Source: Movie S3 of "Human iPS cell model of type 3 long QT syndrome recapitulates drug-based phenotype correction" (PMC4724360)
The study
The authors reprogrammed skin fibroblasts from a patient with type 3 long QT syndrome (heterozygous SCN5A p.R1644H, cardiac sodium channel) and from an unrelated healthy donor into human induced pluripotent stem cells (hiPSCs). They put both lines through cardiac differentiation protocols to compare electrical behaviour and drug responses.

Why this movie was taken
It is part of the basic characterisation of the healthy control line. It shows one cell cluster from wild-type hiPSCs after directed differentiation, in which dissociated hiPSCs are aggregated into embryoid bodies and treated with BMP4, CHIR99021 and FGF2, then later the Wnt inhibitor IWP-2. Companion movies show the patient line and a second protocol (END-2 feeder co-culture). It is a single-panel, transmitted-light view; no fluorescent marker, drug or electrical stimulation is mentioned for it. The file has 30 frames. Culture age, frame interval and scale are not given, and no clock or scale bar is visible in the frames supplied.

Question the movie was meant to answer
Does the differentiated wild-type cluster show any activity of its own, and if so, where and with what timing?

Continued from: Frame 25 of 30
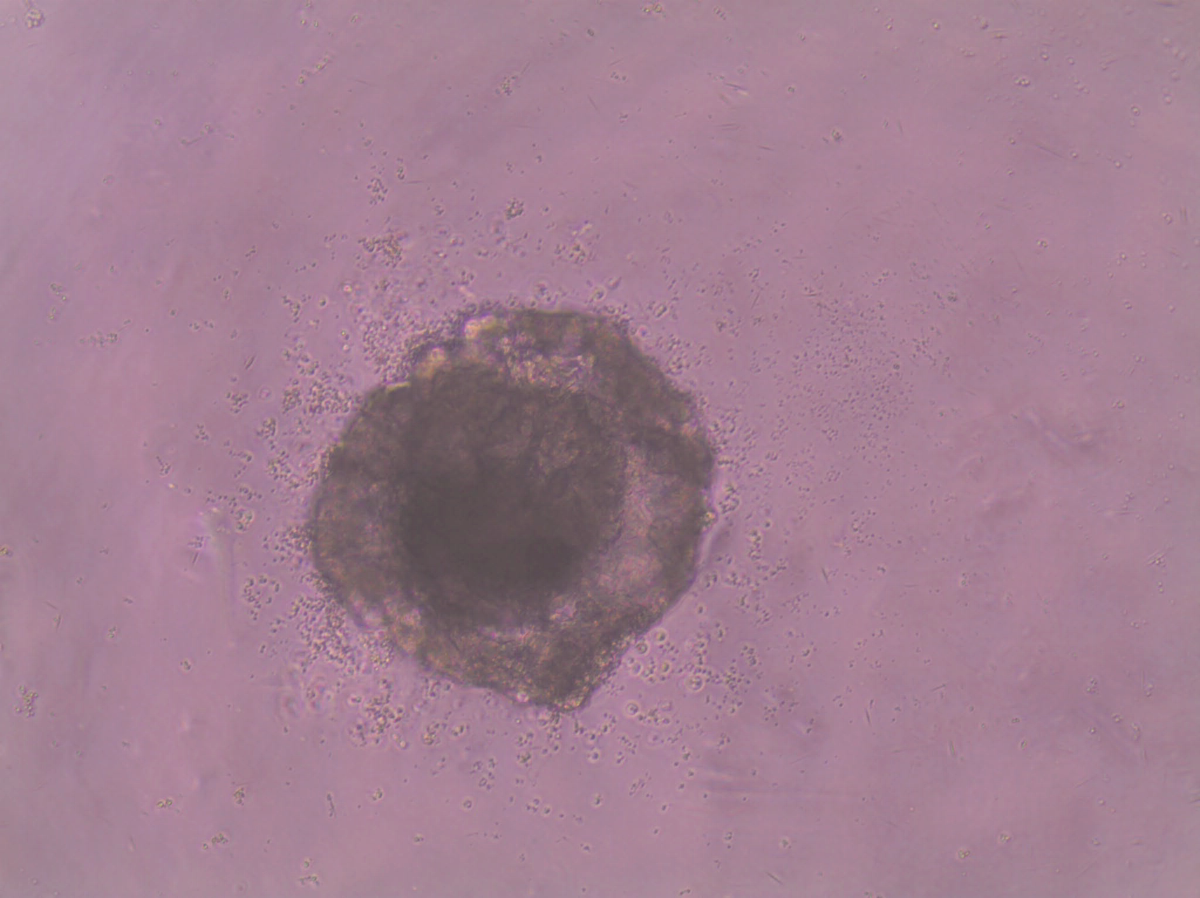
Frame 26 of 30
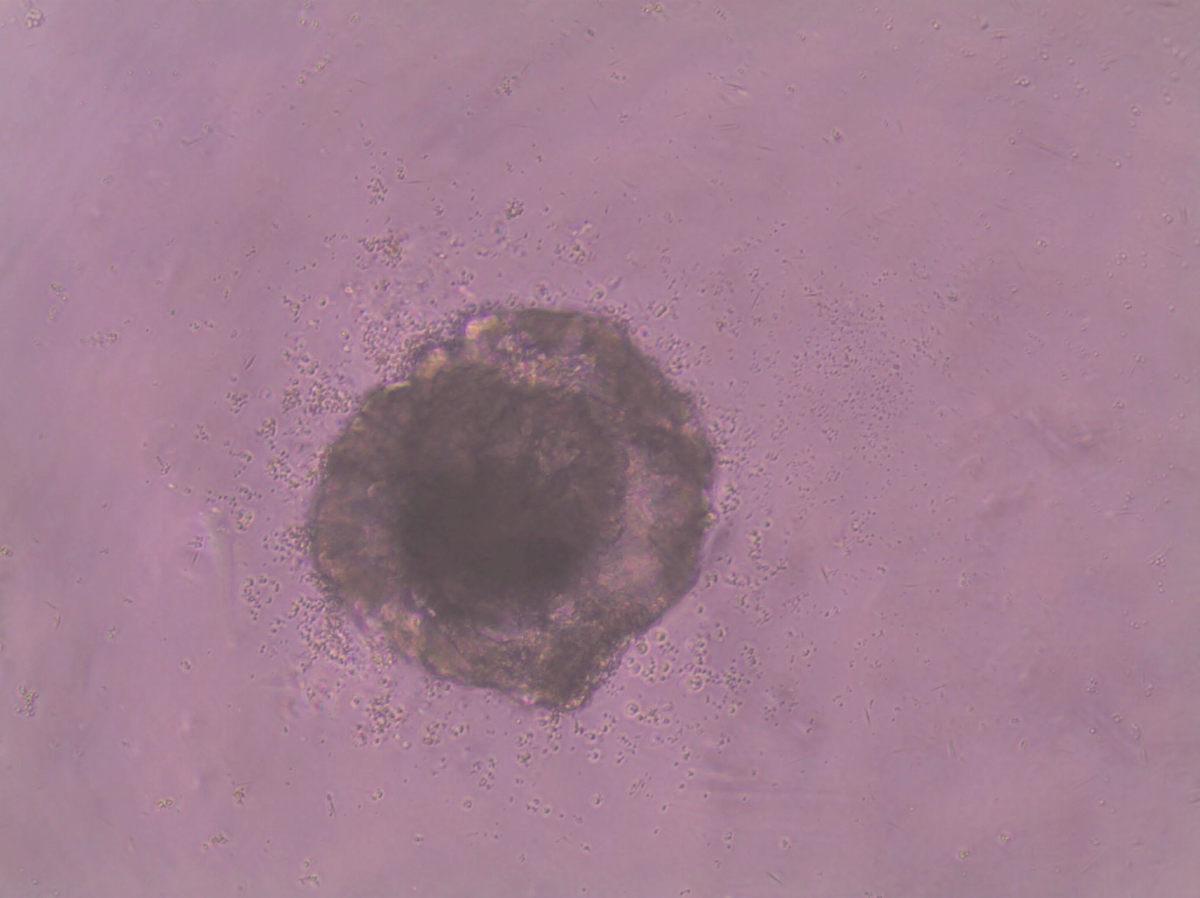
The embryoid body is just starting to relax from its second contraction, but the flank that contracts most has barely let go. Tissue movement is clearest on the opposite side, in the rim and where it meets the core near the lobe. There the texture rearranges, and small pale patches and fold-like lines appear, while the shed cells hold still. The flank with the broad pale pocket eases outward by only about a seventh of its inward travel: the faint edge is still separate from it and the lobe remains pointed.

Falling cytosolic calcium may be letting cross-bridges detach, so that internal tension redistributes before the outline recoils. Uneven residual shortening would look similar.

The flank is behind schedule: at frame 11, the matching point of beat one, it had recoiled about a quarter of its travel. A shift in sampling does not explain this well, because shortening in the two beats lined up 15 frames apart and the margin opposite the flank is recoiling about on time. The flank is more likely holding its shortening slightly longer in this beat, by a fraction of a frame, as cardiomyocyte relaxation or local friction varies.

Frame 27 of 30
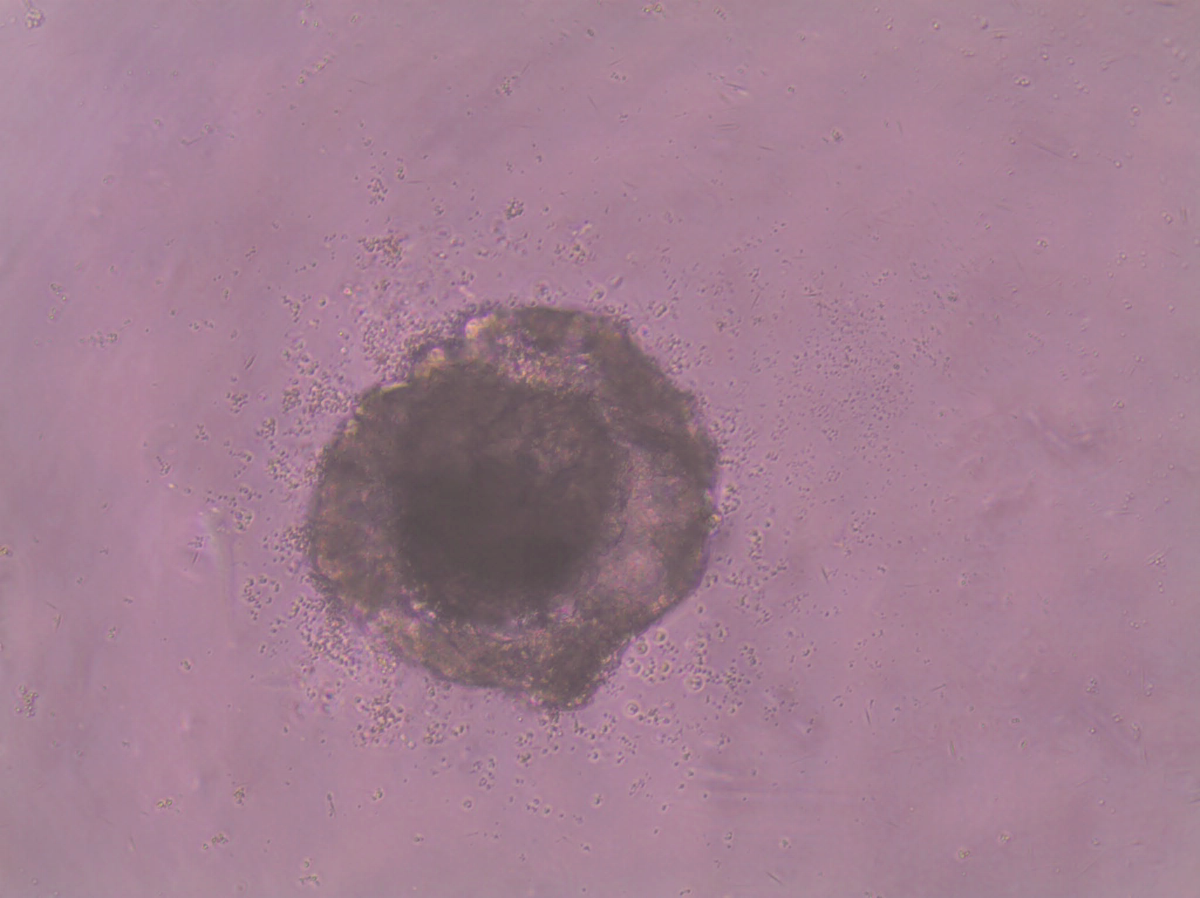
The embryoid body is now clearly relaxing from its second contraction, so the recoil that had barely started a frame ago is under way. The flank with the broad pale pocket moves outward by about a quarter of its travel and its notched margin rounds out, nearly closing the gap to the faint edge outside it. The lobe blunts and a shallow inward curve returns on its side, while softened rim texture suggests movement during the exposure. The shed cells stay put.

Cytosolic calcium is probably falling as SERCA and the sodium-calcium exchanger remove it, letting cross-bridges detach and stretched matrix and non-muscle tissue pull the shape back. Flank and lobe recover within the same interval here.

The recovery is not equally timed across the body. The margin opposite the flank has reached the position it held at frame 12, 15 frames earlier, whereas the flank lies between its positions at frames 11 and 12, about half a frame behind. The second beat therefore has much the same time course as the first, with a slightly slower release of this flank. Recoil is not yet complete.

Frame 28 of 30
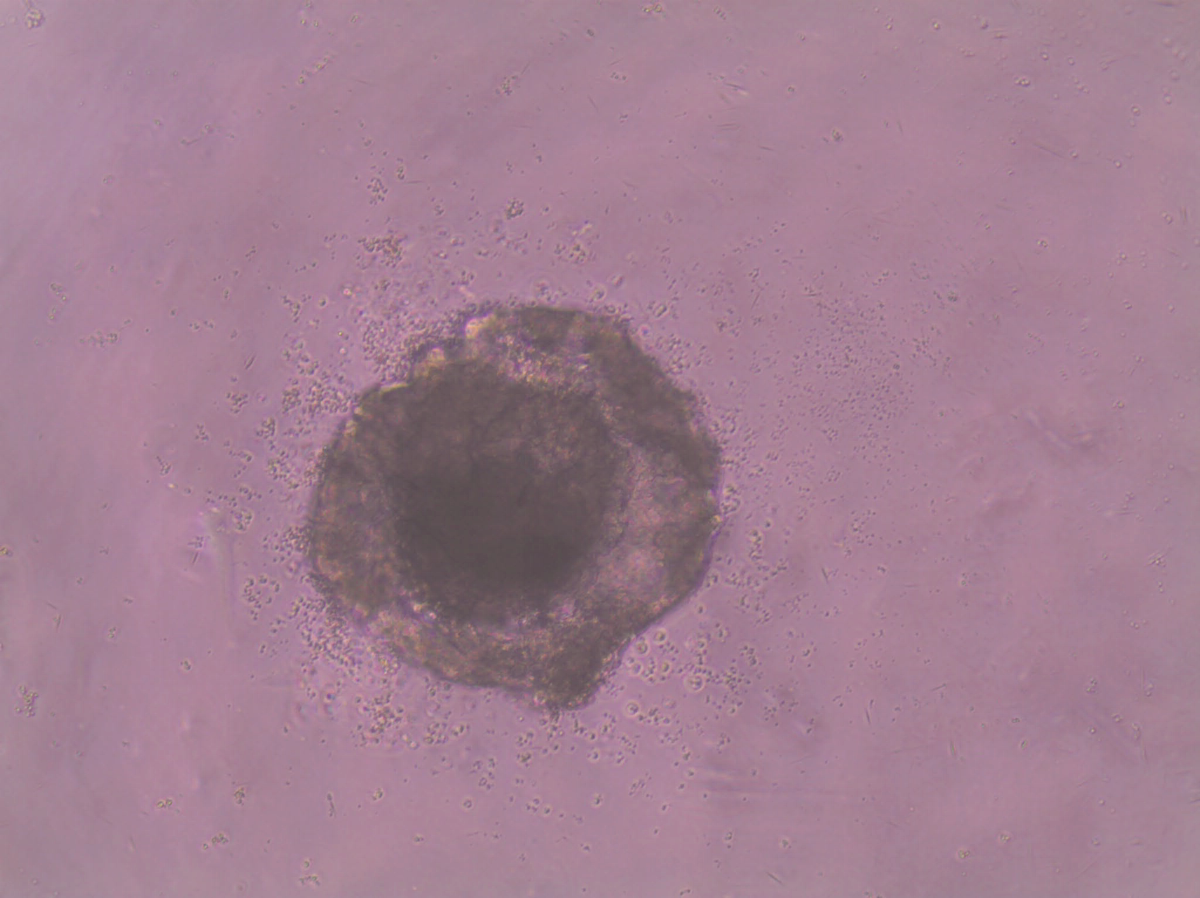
The embryoid body keeps relaxing, and the flank with the broad pale pocket has not yet slowed much. It moves outward by nearly as much as in the previous frame and rounds further, leaving about a third of its inward travel to recover, while the inward curve between it and the lobe deepens a little. Texture in the rim and beside the core is crisper, so the rest of the tissue is slowing. The shed cells stay put.

The flank now stands where it stood at frame 12, 16 frames earlier, while the opposite margin is already close to rest. Its lag behind the rest of the body therefore persists through this recoil. Most cross-bridges have probably detached as cytosolic calcium falls, leaving matrix and non-muscle cells to restore the shape, although some residual active tension in the flank would look the same.

With only two frames left, a third beat at the same spacing of about 15 frames would fall outside the movie. Regularity can be checked only indirectly, from the opening frames, whose slow settling matches the same stage of the first beat about 15 frames later.

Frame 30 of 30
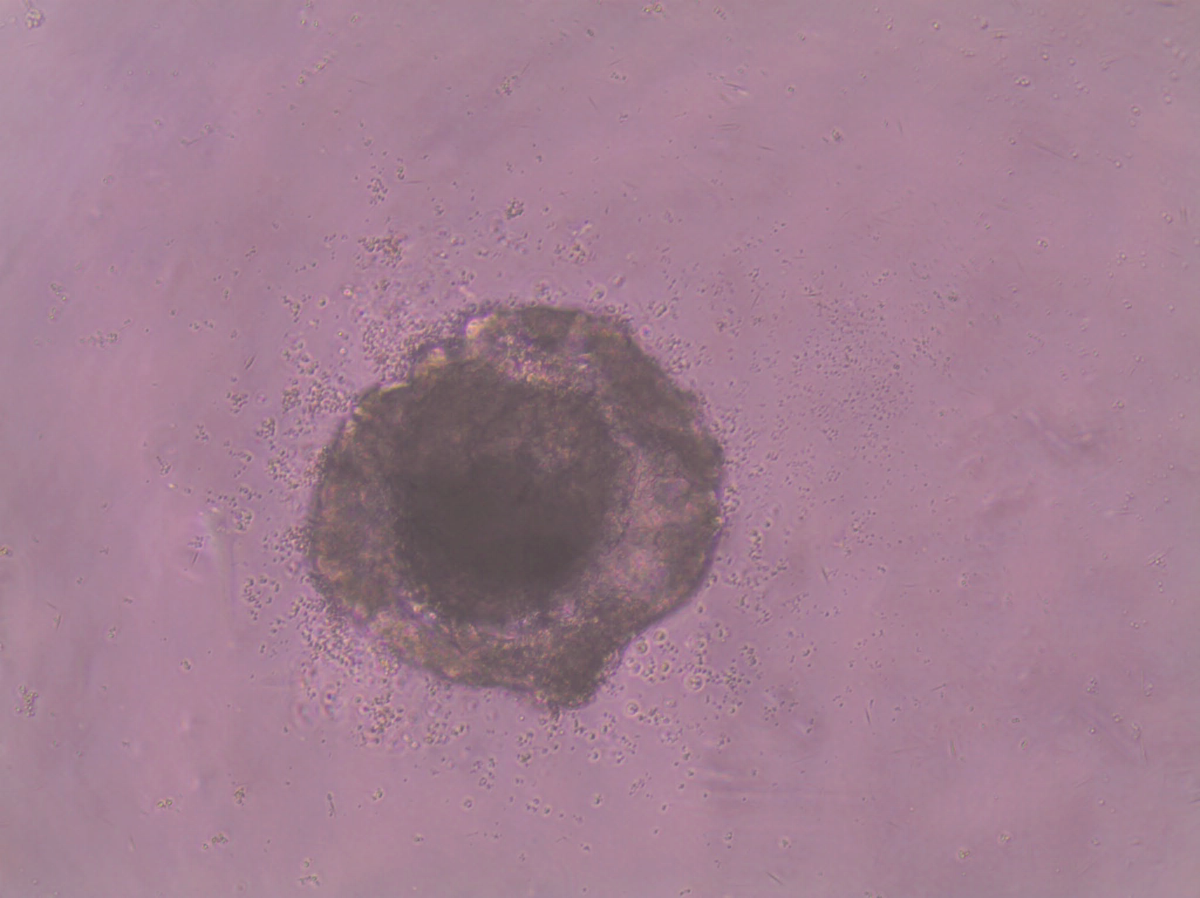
The embryoid body ends the movie close to rest, with its second relaxation slowing into a gentle settling. Over the last two frames the flank with the broad pale pocket recovers about another quarter of its travel, in shrinking steps, and remains about a tenth short of rest. The inward curve beside the lobe deepens slightly, and the rounded profile in the pocket sharpens, as it did at frame 15. That profile is probably a soft cavity or cyst, distorted by each beat and then recovering as cytosolic calcium and cross-bridge force fall and matrix and non-muscle cells creep back.

This stage most resembles frame 14, so the late recovery runs about 16 frames after the first beat's, whereas shortening was 15 frames apart; otherwise both beats followed a similar time course. The wild-type cluster therefore contracted twice with no stimulus reported, most visibly in this flank and the lobe, with a quiet pause between beats. This supports working, coupled cardiomyocytes, but movement alone cannot locate the pacemaker, show sodium current or action potential duration, or give a rate. Regularity rests on one full interval and the apparent tail of an earlier beat at the start.

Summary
This wild-type hiPSC embryoid body contains tissue that contracts and recovers, most likely through electrically coupled cardiomyocytes. In such cells, depolarisation triggers calcium release and sarcomere shortening, and calcium removal then lets stretched matrix and neighbouring cells restore the shape. The movie shows only the mechanical result.

The tissue was quiet through frame 6, apart from a slow outward creep of one flank that looks like the tail of an unrecorded earlier beat. It began contracting at frame 7 and reached strong shortening at frames 9–10, when its projected area was down by about 3–4%. The flank with the pale pocket became angular and notched, coming in by about 4% of the body's width, and the lobe sharpened. Rapid recoil at frames 11–12 gave way to slow settling through about frame 15, and the tissue was almost still by frame 19.

A second contraction began faintly at frame 22, involved most of the body at frame 23, held near full shortening at frames 24–25, started to relax at frame 26 and was still settling at frame 30. Shortening in the two beats is about 15 frames apart. The final outline closely resembles frame 1, so each deformation was largely reversible. The pale zone beside the core is also visible in frame 1 and is a resting feature.

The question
The cluster is active: it contracts twice with no stimulus reported, and the shed cells around it stay put. First movement at frames 7 and 22, shortening at 9–10 and 24–25, and recoil at 11–12 and 26–28 show this clearly.

Where and when are answered only partly. In both beats the rim beside the lobe and tissue near the core move first, and the margin of the pale-pocket flank follows a frame later but travels farthest. Passive pulling and the opaque core hide where force originates. The spacing of about 15 frames is one full interval; frames 1–6 match frames 16–21, which suggests an earlier beat at a similar spacing. This hints at regularity but does not prove it, and gives no rate in seconds. Cardiomyocyte identity, pacemaker site, sodium current and action potential duration cannot be read from movement.

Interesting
1. The same flank folds into the same notch in both beats (frames 9 and 25), leaving a faint edge just outside it. This could reflect a fixed muscle band beneath a loosely attached layer, or soft tissue buckling. The repeat is certain; the cause is a guess. Troponin T and laminin staining of this cluster, with calcium imaging, would test it.

2. The rounded profile in the pale pocket is distinct in frames 1 and 30, lost at full contraction and still faint at frame 13, when the outline has nearly recovered. It could be a compliant fluid-filled cyst that refills slowly, though a focus shift is possible. I am moderately confident of the pattern. Optical sectioning with a fluid tracer would test it.

3. Visible deformation fills roughly half the beat interval, and the pale-pocket flank keeps its own timing. It starts after the rest of the rim in both beats, and in the second it releases about half a frame to one frame later than in the first, although the opposite margin recoils on schedule. Slower calcium removal in that flank, or passive viscoelastic lag, could cause this. The difference is less than a frame or so in one pair of beats. High-speed calcium and motion recording over many beats, with and without partial SERCA inhibition, would help separate them.

